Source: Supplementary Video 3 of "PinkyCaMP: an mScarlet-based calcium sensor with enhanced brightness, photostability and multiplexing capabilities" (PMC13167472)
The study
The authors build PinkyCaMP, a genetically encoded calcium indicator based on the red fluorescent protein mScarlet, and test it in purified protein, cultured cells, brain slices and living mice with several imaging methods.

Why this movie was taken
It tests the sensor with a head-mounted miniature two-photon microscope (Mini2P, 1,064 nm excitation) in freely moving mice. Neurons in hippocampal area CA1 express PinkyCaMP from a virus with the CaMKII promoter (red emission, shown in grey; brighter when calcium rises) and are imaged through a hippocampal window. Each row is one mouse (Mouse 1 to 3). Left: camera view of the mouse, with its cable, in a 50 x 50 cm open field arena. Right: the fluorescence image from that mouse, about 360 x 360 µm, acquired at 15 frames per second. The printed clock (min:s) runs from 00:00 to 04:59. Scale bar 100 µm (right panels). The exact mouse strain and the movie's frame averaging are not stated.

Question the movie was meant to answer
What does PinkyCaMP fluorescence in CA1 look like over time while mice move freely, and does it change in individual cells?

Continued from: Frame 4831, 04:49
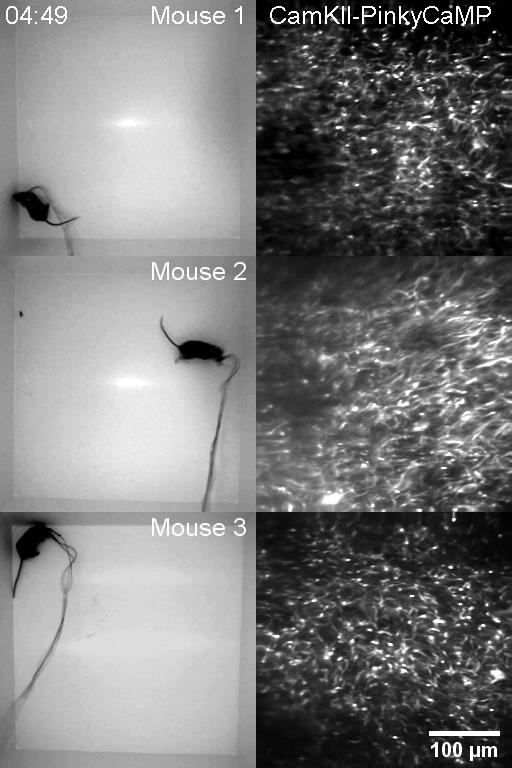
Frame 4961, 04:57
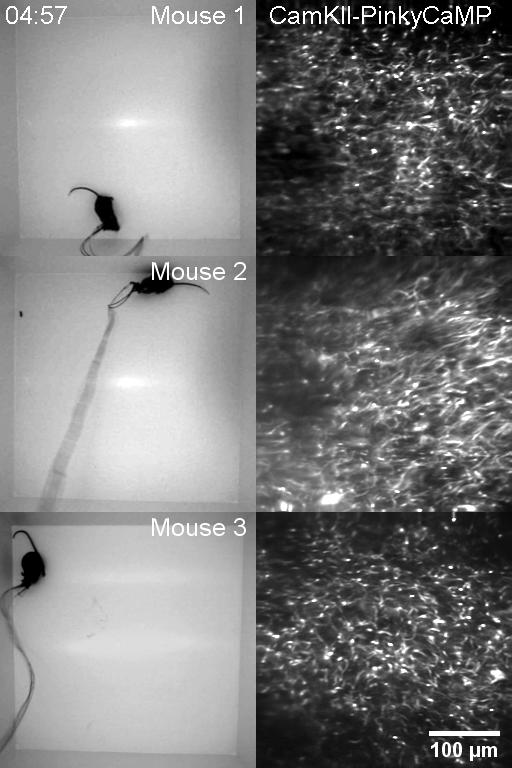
CA1 activity in Mouse 1 passes through four neurons around the time the animal leaves its corner. The cell lit at 04:49 decays while a mid-field cell is bright at 04:50; a soma-sized profile near one side is unremarkable at 04:51, bright at 04:52 while the mouse has barely moved, and fading by 04:54. A different mid-field profile then lights up at 04:54 and fades by 04:56, as the animal moves off. Each was probably a short spike burst. The first three began before any clear change of place, so head movement, internal activity or preparation to move could matter.

In Mouse 2, a profile at the field edge beside the persistent patch brightens by 04:54, as the animal rounds a corner, and is still lit at 04:57 along the next wall, probably through repeated firing. The raised background persists, making a brief shared burst still less likely.

Mouse 3 turns in its corner with only modest single-cell rises at 04:51 and 04:53, and its compact bright spot still persists.

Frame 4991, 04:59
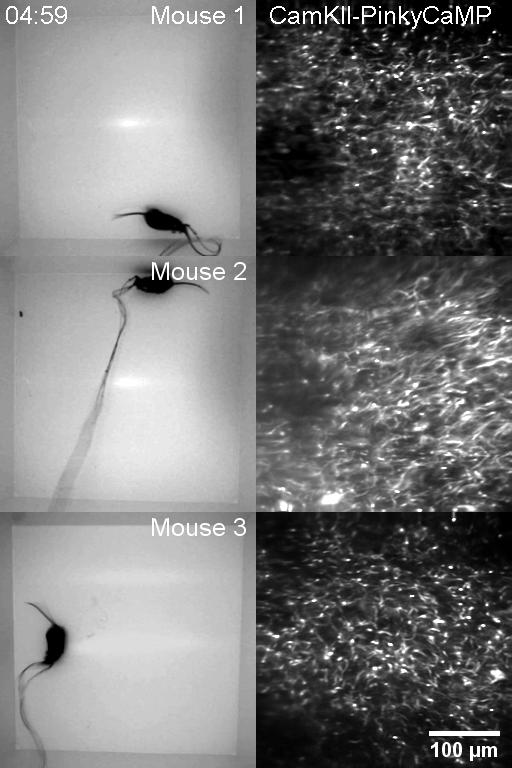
The imaged CA1 neurons are mostly quiet in these last two seconds, but Mouse 2 adds new activity at the very end. Its edge cell beside the persistent patch stays lit, and at 04:59 two further mid-field profiles brighten although the animal barely moves, so a change of place is again not needed. Mouse 1 turns and walks along the wall with no more than a faint mid-field rise, and Mouse 3 leaves its corner without a clear transient. Turning or starting to move therefore does not reliably recruit these cells. The bright patch remains.

Across the five minutes, a limited set of CA1 cells brightened and dimmed within seconds, again and again, in all three mice, most often in Mouse 2 and least often in Mouse 3. This supports cell-specific calcium signals during free movement. A few Mouse 2 cells fired mainly at one wall or corner on repeated visits, which favours place coding for them, whereas other bursts began or ended without a change of place.

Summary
CA1 pyramidal neurons integrate entorhinal and CA3 input. When they spike, calcium enters and PinkyCaMP brightens; as calcium is cleared and unbinds, it dims. Over five minutes, all three exploring mice showed sparse, largely asynchronous activity throughout: single soma-sized profiles lit up within about a second and typically lost half their signal in one to two seconds, above a mesh that kept its pattern. A limited set of cells, roughly 17, 25 and 12 in Mice 1 to 3, produced about 95, 165 and 50 transients, and nearly all of these cells fired more than once. Mouse 1 was active from 00:09 onward. In Mouse 2, one cell burst at 00:31, 00:33 and 00:38, another flared at 00:50, 01:06 and 01:13, and different cells followed one another from 01:25 to 01:30. In Mouse 3, one cell fired at 00:17, 00:46, 02:23, 03:00 and 03:40, among other times. Some bursts came with running, but others began or ended while the animal stayed put. The cores of Mouse 2's bright patch and Mouse 3's compact spot stayed bright throughout; a separate lobe beside the patch flickered until about 01:19.

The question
The movie answers the question clearly in qualitative terms: PinkyCaMP fluorescence does change in individual CA1 cells while mice move freely, as brief, local, repeated rises above a mostly steady background. The best evidence is a cell that is dark, bright, then dark: Mouse 1 at 01:40, 01:46 and 01:52; Mouse 2 at 01:24, 01:25 and 01:28; Mouse 3 at 03:21, 03:24 and 03:27. At 02:43, Mouse 1 has two lit profiles that are absent at 04:05. It answers only partly how large or fast the signals are, since the images are evidently motion-corrected and denoised, and there are no spike recordings or calcium-insensitive control. The motionless mesh is therefore not independent proof of stable focus, and slow whole-field brightness swings are probably not neural.

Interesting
First, some Mouse 2 cells look place-tuned. One beside the bright patch had about 90% of its activity along one wall, where the mouse spent about 40% of the time. A cell, or two lying within a soma's width of each other, lit on all six visits to one corner area. Both biases exceeded time-shifted shuffles. In other work, about half of active CA1 cells imaged with this kind of microscope were place-modulated [PMC8970296]. I am moderately confident, since visits were few, the corner signal also appeared elsewhere and the wall cell missed some visits. Longer sessions with occupancy-normalised maps, and rotated or added walls, would test it.

Second, some neurons fire without a change of place. Mouse 1's edge cell started at 02:41, about two seconds after the animal stopped, and persisted until it left; another did much the same at a different wall from 03:07. Location-specific firing during immobility is known [PMC5576488], but internal activity or head movement could also drive this. I am sure of the timing, unsure of the cause. Simultaneous field potential and head-motion recording would test it.

Third, movement related differently to activity across mice: onsets were somewhat commoner during running in Mouse 2, rarer in Mouse 3 and unrelated in Mouse 1. This may reflect where each animal happened to pause, or different imaged cells or depths. My confidence is low with three mice; more sessions in each would show whether it holds.

